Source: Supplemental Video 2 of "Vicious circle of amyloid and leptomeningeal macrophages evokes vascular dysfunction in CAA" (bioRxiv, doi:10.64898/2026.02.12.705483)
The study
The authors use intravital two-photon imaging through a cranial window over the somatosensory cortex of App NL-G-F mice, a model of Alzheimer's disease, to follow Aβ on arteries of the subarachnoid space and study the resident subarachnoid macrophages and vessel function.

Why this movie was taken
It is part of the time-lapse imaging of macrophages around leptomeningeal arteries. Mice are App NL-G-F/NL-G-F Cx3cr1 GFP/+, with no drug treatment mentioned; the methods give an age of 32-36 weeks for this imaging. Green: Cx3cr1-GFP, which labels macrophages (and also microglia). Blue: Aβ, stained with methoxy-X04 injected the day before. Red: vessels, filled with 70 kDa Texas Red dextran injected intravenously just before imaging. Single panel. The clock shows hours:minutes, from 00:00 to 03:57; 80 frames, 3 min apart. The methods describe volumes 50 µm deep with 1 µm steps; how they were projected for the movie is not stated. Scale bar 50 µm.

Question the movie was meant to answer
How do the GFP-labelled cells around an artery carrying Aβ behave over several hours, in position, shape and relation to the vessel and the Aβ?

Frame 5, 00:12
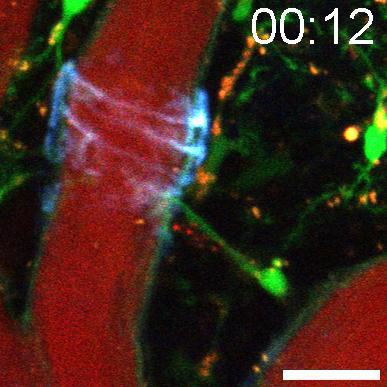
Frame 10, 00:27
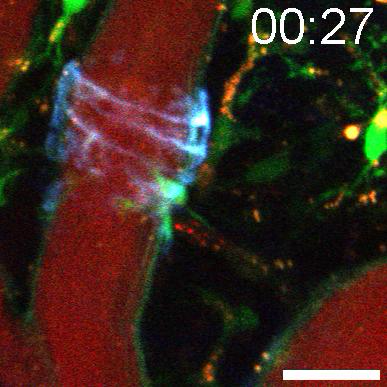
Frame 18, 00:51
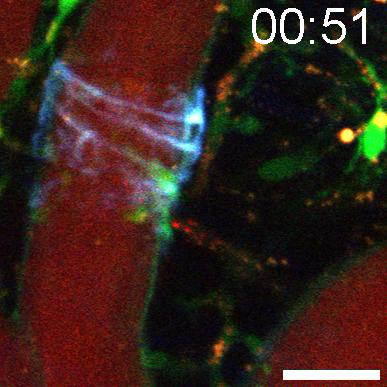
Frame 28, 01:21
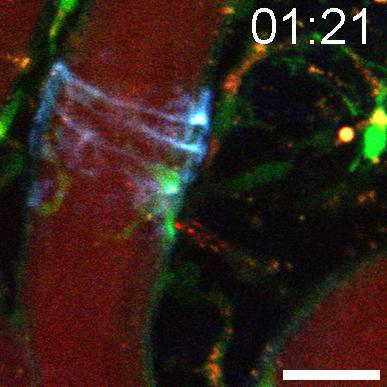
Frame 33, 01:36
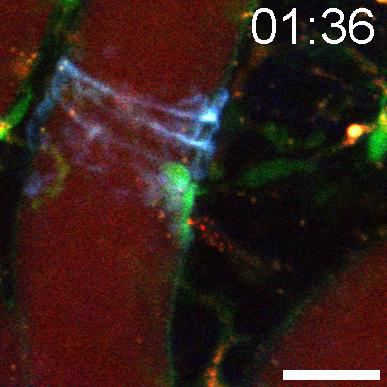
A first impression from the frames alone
A GFP-positive cell follows its own pre-placed process onto the amyloid-bearing wall within minutes, then stays for about three and a half hours. Seen: a process already reaches the lower end of the deposit before the round body moves. The process brightens and thickens, the body elongates along it, and between 00:15 and 00:27 the cell travels about 65 µm, leaving a thin strand behind. From then on it only probes and reshapes. Known: many border-associated macrophages are described as having fairly stationary bodies with motile processes. Inference: this is a two-step search, with process contact first and body relocation second, followed by a switch from migration to firm adhesion. Amyloid, damaged wall or an existing cell there could be the stop signal. It is a single event, so attraction to Aβ is not shown.

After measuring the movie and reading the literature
One immune cell crawls onto an amyloid-coated artery
In one movie, one round green immune cell beside a brain-surface artery sends a thin arm to the amyloid-coated wall and pulls its body about 70 µm along it in 12 minutes, and green signal stays there for three and a half hours; two other green cells cross the same deposit without stopping.

What is missing comes first. The original depth stacks, a marker of cell origin and landings at amyloid-free wall are not available, so contact, identity and cause are untested. The boldest claim kept rests on 1 of 1 arriving cell in one movie.

That event is real. A round, bright Cx3cr1-GFP cell sits about 70 µm from the lower end of an amyloid band on a surface artery. A thin green process runs from it to the wall. Its wall end is within noise in the first three frames; by frame 5 (00:12) it is above background along its whole length while the body has not left. Between 00:15 and 00:27 the body stretches along it and moves 70 µm, fastest step 9.7 µm/min, leaving a strand that soon disappears. Green off the wall falls from about 124,500 to 1,000 units while green at the wall rises from about 1,200 to 59,000. The landing patch stays bright in every later frame to 03:57.

Several measurements go the other way. Half of the cell's green is not recovered, the wall total later climbs to 82,000, a lower patch brightens before the body arrives, and two parts are visible from about frame 29. A second cell joining is possible.

The two-step search reading is partly supported: the order is seen, the search, adhesion and stop signal are inferred. Two of three moving GFP cells cross the same deposit at 6-12 µm/min without stopping. They may be patrolling monocytes in the lumen; the speed fits small vessels, though the review gives 36 µm/min for the carotid artery. By eye, another thin process reaches towards amyloid-free wall around frames 32-34 with no body following.

The arriving cell is poor in red granules: red/green 0.21-0.29 against 0.33-0.47 in a sessile neighbour, and nearby granules stay behind when it leaves. Another reference group starts at 0.30, so this only weakly favours a monocyte-derived cell. The parabiosis tests where Aβ comes from, not these cells.

The authors already present this cell. Fig. 2F marks it from 00:00 to 02:00, and the text gives migration in about 30 min with adhesion; Fig. 2G-H plots speed and distance. Leading-process migration is known, for instance in microglia near a laser lesion. What is added is the order, the 12-minute burst, the longer stay and the passers-by: kinetic detail and a caution, not a new phenomenon.

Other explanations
1. Different or additional cell at the wall. For: two parts later, early lower brightening, later total above arrival total. Against: little signal at f1-2; gain coincides with off-wall loss. Full replacement about 10%, an extra cell joining about 25%. Needs 3D; not run.
2. Monocyte-derived cell, not a resident macrophage. For: round; red/green 0.21-0.29 against 0.33-0.47 in a sessile bright cell; red granules remain at the old site after it leaves; peak step 9.7 µm/min overlaps the crossing cells' 6-12. Against: the top-left reference starts at 0.30 (range to 0.83), almost touching the arriving cell's 0.29; few reference cells, some masks saturated or mixed; old-site granule peak varies 66-184; the cell is not over a vessel; residents can round up. About 35%. No marker; not run.
3. Two-step search for amyloid. Sequence fits (1 of 1), but damaged wall or a nearby red-speckled strand ending near the landing site fits as well. About 25%; needs amyloid-free wall, not available.
4. Drift, focus or projection artefact. Registered; whole-cell movement over five frames; two of three control boxes flat. Under 3%.
5. The 2 crossing cells are intraluminal patrolling monocytes and so not a fair comparison. For: hook round the branch, nearly the same route. About 65%; no depth.

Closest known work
Nearest: source preprint (opened): same cell, migration, adhesion, presence to 02:00. Left as new: process-first order in 1 cell, 12 min burst, signal to 03:57, 2 passers-by.
PMC13476746 (opened): Cx3cr1-GFP microglia near a laser lesion extend processes within the hour and form one long leading process before the body migrates. Same order; differs in cell, place, trigger and speed (3.1 µm/h).
PMC5742122 (opened): patrolling monocytes at about 9-17 µm/min in small vessels but about 36 in carotid artery; the crossing cells (6-12) match small vessels, not the artery value.
PMC8485030 (opened): review, patrolling monocytes and Aβ in brain veins (citing Michaud 2013, not opened); luminal, venous.
PMC13171100 (opened): calcium imaging of meningeal macrophages; no relocation in passages read.
PMC10469415, PMC10548599, PMC9837109: search results only, not opened.

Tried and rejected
Raw green at the deposit was rejected because methoxy-X04 bleeds into green. Blob tracking after frame 10 merges with the deposit; box sums and peaks used instead. A parallel shifted line was a poor null (one bin reads 21-41 throughout, from a fixed granule); later frames of the same line were used. Blue fell from 67.8 to 48.2 and recovered to 56-59 with focus and drift, so no claim on amyloid removal. Video S1 cannot serve as control. Searches for process-first relocation of border macrophages found nothing closer than microglia.

